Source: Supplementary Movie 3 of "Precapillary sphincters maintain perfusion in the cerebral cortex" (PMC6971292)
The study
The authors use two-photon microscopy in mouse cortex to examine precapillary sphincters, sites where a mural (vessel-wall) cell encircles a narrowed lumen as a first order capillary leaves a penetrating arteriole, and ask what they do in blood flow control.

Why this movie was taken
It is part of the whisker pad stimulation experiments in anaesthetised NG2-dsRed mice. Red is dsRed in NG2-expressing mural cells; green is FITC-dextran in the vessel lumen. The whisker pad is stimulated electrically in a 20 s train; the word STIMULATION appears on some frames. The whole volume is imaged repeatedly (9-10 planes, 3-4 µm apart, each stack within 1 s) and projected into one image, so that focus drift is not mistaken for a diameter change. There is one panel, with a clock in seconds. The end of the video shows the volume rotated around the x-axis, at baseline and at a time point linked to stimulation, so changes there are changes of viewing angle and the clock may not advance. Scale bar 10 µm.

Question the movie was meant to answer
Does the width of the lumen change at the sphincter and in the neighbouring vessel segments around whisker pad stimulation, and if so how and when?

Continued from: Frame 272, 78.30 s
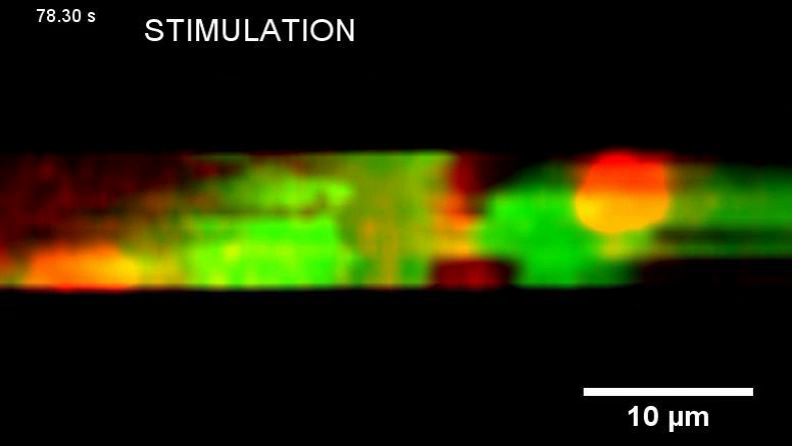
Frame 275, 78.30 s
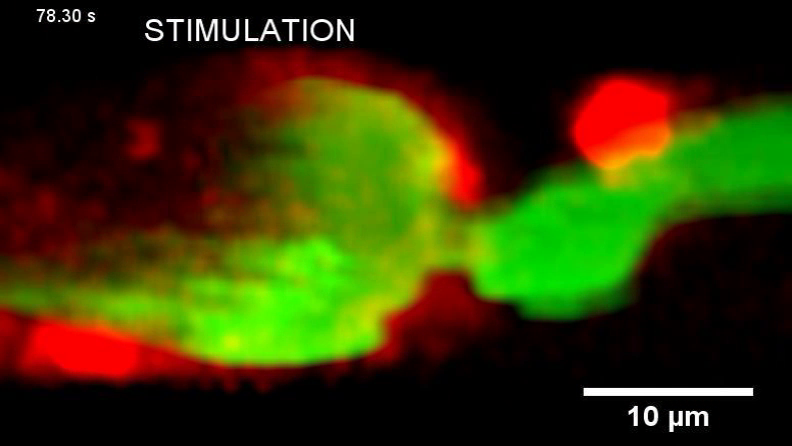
The arteriole's mural tone does not change here: the same dilated volume at 78.30 s turns from side-on toward its broad face, so the lumen's apparent growth from about 8 to 17 µm is a change of angle.

The turn separates the mural cell at the shoulder from the sphincter neck. Its brightest dsRed, which overlapped the neck side-on, now forms a band along the arteriole's shoulder that ends at the neck, with a dimmer dsRed wedge on the opposite flank. Part of the side-on overlap was therefore projection, and I would soften my claim that it shows a grip around the neck. The dye bridge between these flanks is about 3-4 µm wide and dimmer than the bulb, which fits a passage also thin in depth, although red cells could dim it too. The sphincter thus remains much narrower than the relaxed arteriole.

The probable pericyte soma mostly clears the dye again, still touching the capillary wall, with no sign of its own response.

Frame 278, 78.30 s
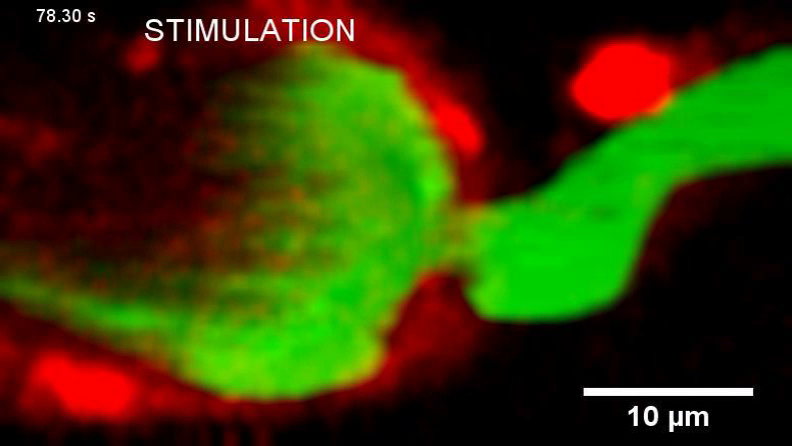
The arteriole's mural tone does not change here, because the frozen volume at 78.30 s is only turning to its broad face. The lumen's spread from about 17 to 20-21 µm therefore recovers the dilated calibre and is not further relaxation.

The brightest dsRed on the arteriole's shoulder moves away from the sphincter to about 4 µm from it, leaving dimmer dsRed on both flanks and across the dye bridge. I would refine my last note: the bright part is probably the mural cell body, and only thinner wall or processes reach the neck. The bridge is about 3.8 µm wide, no wider than baseline at this same tilt, so this view alone shows no opening. Most other broad angles and the average over the dilation do show one, of roughly half a micrometre, and with resistance scaling as the inverse fourth power of radius even that could nearly double flow through the neck at constant pressure.

The probable pericyte soma touches only the capillary wall. The capillary is near 6 µm, as in the baseline volume at 0.90 s, which caught it unusually wide; its dilation shows only against the later baseline.

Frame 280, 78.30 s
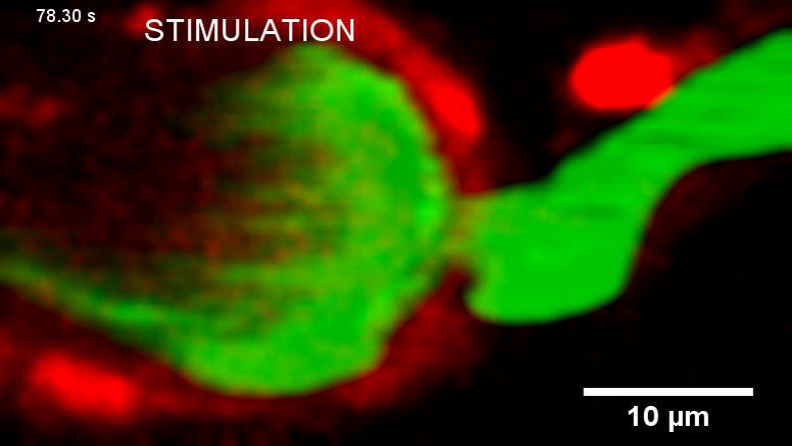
The arteriole's mural tone does not change here: the dilated volume at 78.30 s tilts only slightly further, and the lumen stays about 20-21 µm across.

This small turn clarifies the wall at the sphincter. The mural cell body on the arteriole's shoulder now shows a dimmer dsRed-positive extension tapering about 3 µm to one flank of the neck, with a wedge of dsRed on the other. The mixed dye-dsRed signal between them shrinks to a band only about 1-1.5 µm long, along the direction of flow. This supports thin processes, rather than the cell body, wrapping the entrance, though a closed ring remains unproven. The passage is about 4 µm wide, against 3.4 µm at baseline in the same view.

Across the movie, the arteriole, sphincter and capillary all widen with stimulation, by roughly 15% in the arteriole and neck and 6-15% along the capillary. All then narrow below rest for about twenty seconds before recovering. The bulb does not dilate but shares the later constriction. The sphincter's change is the noisiest of these, and the probable pericyte soma stays against the capillary wall.

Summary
NG2-dsRed mural cells control how blood leaves the penetrating arteriole for its first order capillary. At rest, the arteriole lumen is about 17 µm wide. It opens through a neck of roughly 3 µm, flanked by dsRed-positive wall, into a bulb of about 8 µm and a capillary of about 5 µm. Rotated views support a mural cell wrapping the neck, with its body on the arteriole's shoulder, but do not resolve a closed ring. In electron microscopy, layers of mural cell processes encircle such sphincters (PMC10762554).

Stimulation runs from about 60 to 80 s. Mural cells then relax, probably as signals from active neurons lower their calcium. The arteriole reaches 19 µm at 66 s, holds near 19.7 µm from 68 to 86 s and returns to 17 µm by 97 s. The neck and capillary widen with it, and the bulging arteriole shortens the neck. From about 95 to 116 s every segment is narrower than at rest, then recovers by about 120-130 s, more slowly where the capillary leaves the bulb. Later frames rotate the still volumes from 0.90 and 78.30 s.

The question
The movie answers yes for the sphincter and its neighbours, with different certainty. The arteriole widens by 15%, then falls to 16.6 µm, about 3% below rest, at 101-116 s. The capillary widens from about 5 to 5.6 µm (6-15% depending on position), then narrows to 7-14% below rest. The bulb does not dilate but falls from about 8.1 to 7.6 µm. The sphincter flickers strongly in single frames, but its average width goes from about 3.1 µm to 3.6 µm between 65 and 94 s, then to 2.8 µm until 116 s. Both changes exceed what resampling the baseline flicker gives. Most matching broad views at 0.90 and 78.30 s also show a wider neck, although some tilts and the side-on views do not. The pattern, with the bulb dilating least, matches other sphincters, although there the sphincter dilates most (PMC12634987). This is one vessel and one stimulation, without an unstimulated control.

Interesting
1. The dilating arteriole bulges about 1 µm toward the bulb and shortens the neck while the neck widens. Resistance could therefore fall partly through geometry, and not only through the sphincter's own muscle. The shortening is fairly certain; its share of the effect is a guess. Calcium imaging of the sphincter cell alongside red cell velocity, or silencing that cell alone, would test it.

2. After stimulation all segments constrict below rest together, most strongly where the capillary leaves the bulb. The common timing suggests a shared signal or spread between coupled mural cells; this is a guess, but the narrowing is clear. A passive fall in pressure could contribute. Repeated trials with blood pressure and mural cell calcium recorded would separate these.

3. Dye in the neck flickers and splits into paired strands, and dark streaks enter the bulb. Red cells probably deform to pass, as they visibly do at another sphincter in this study's Movie 5, so the neck might also influence how many enter the capillary. I am fairly sure of the cells, unsure of the filtering. Fast line scans with labelled red cells on both sides would test it.

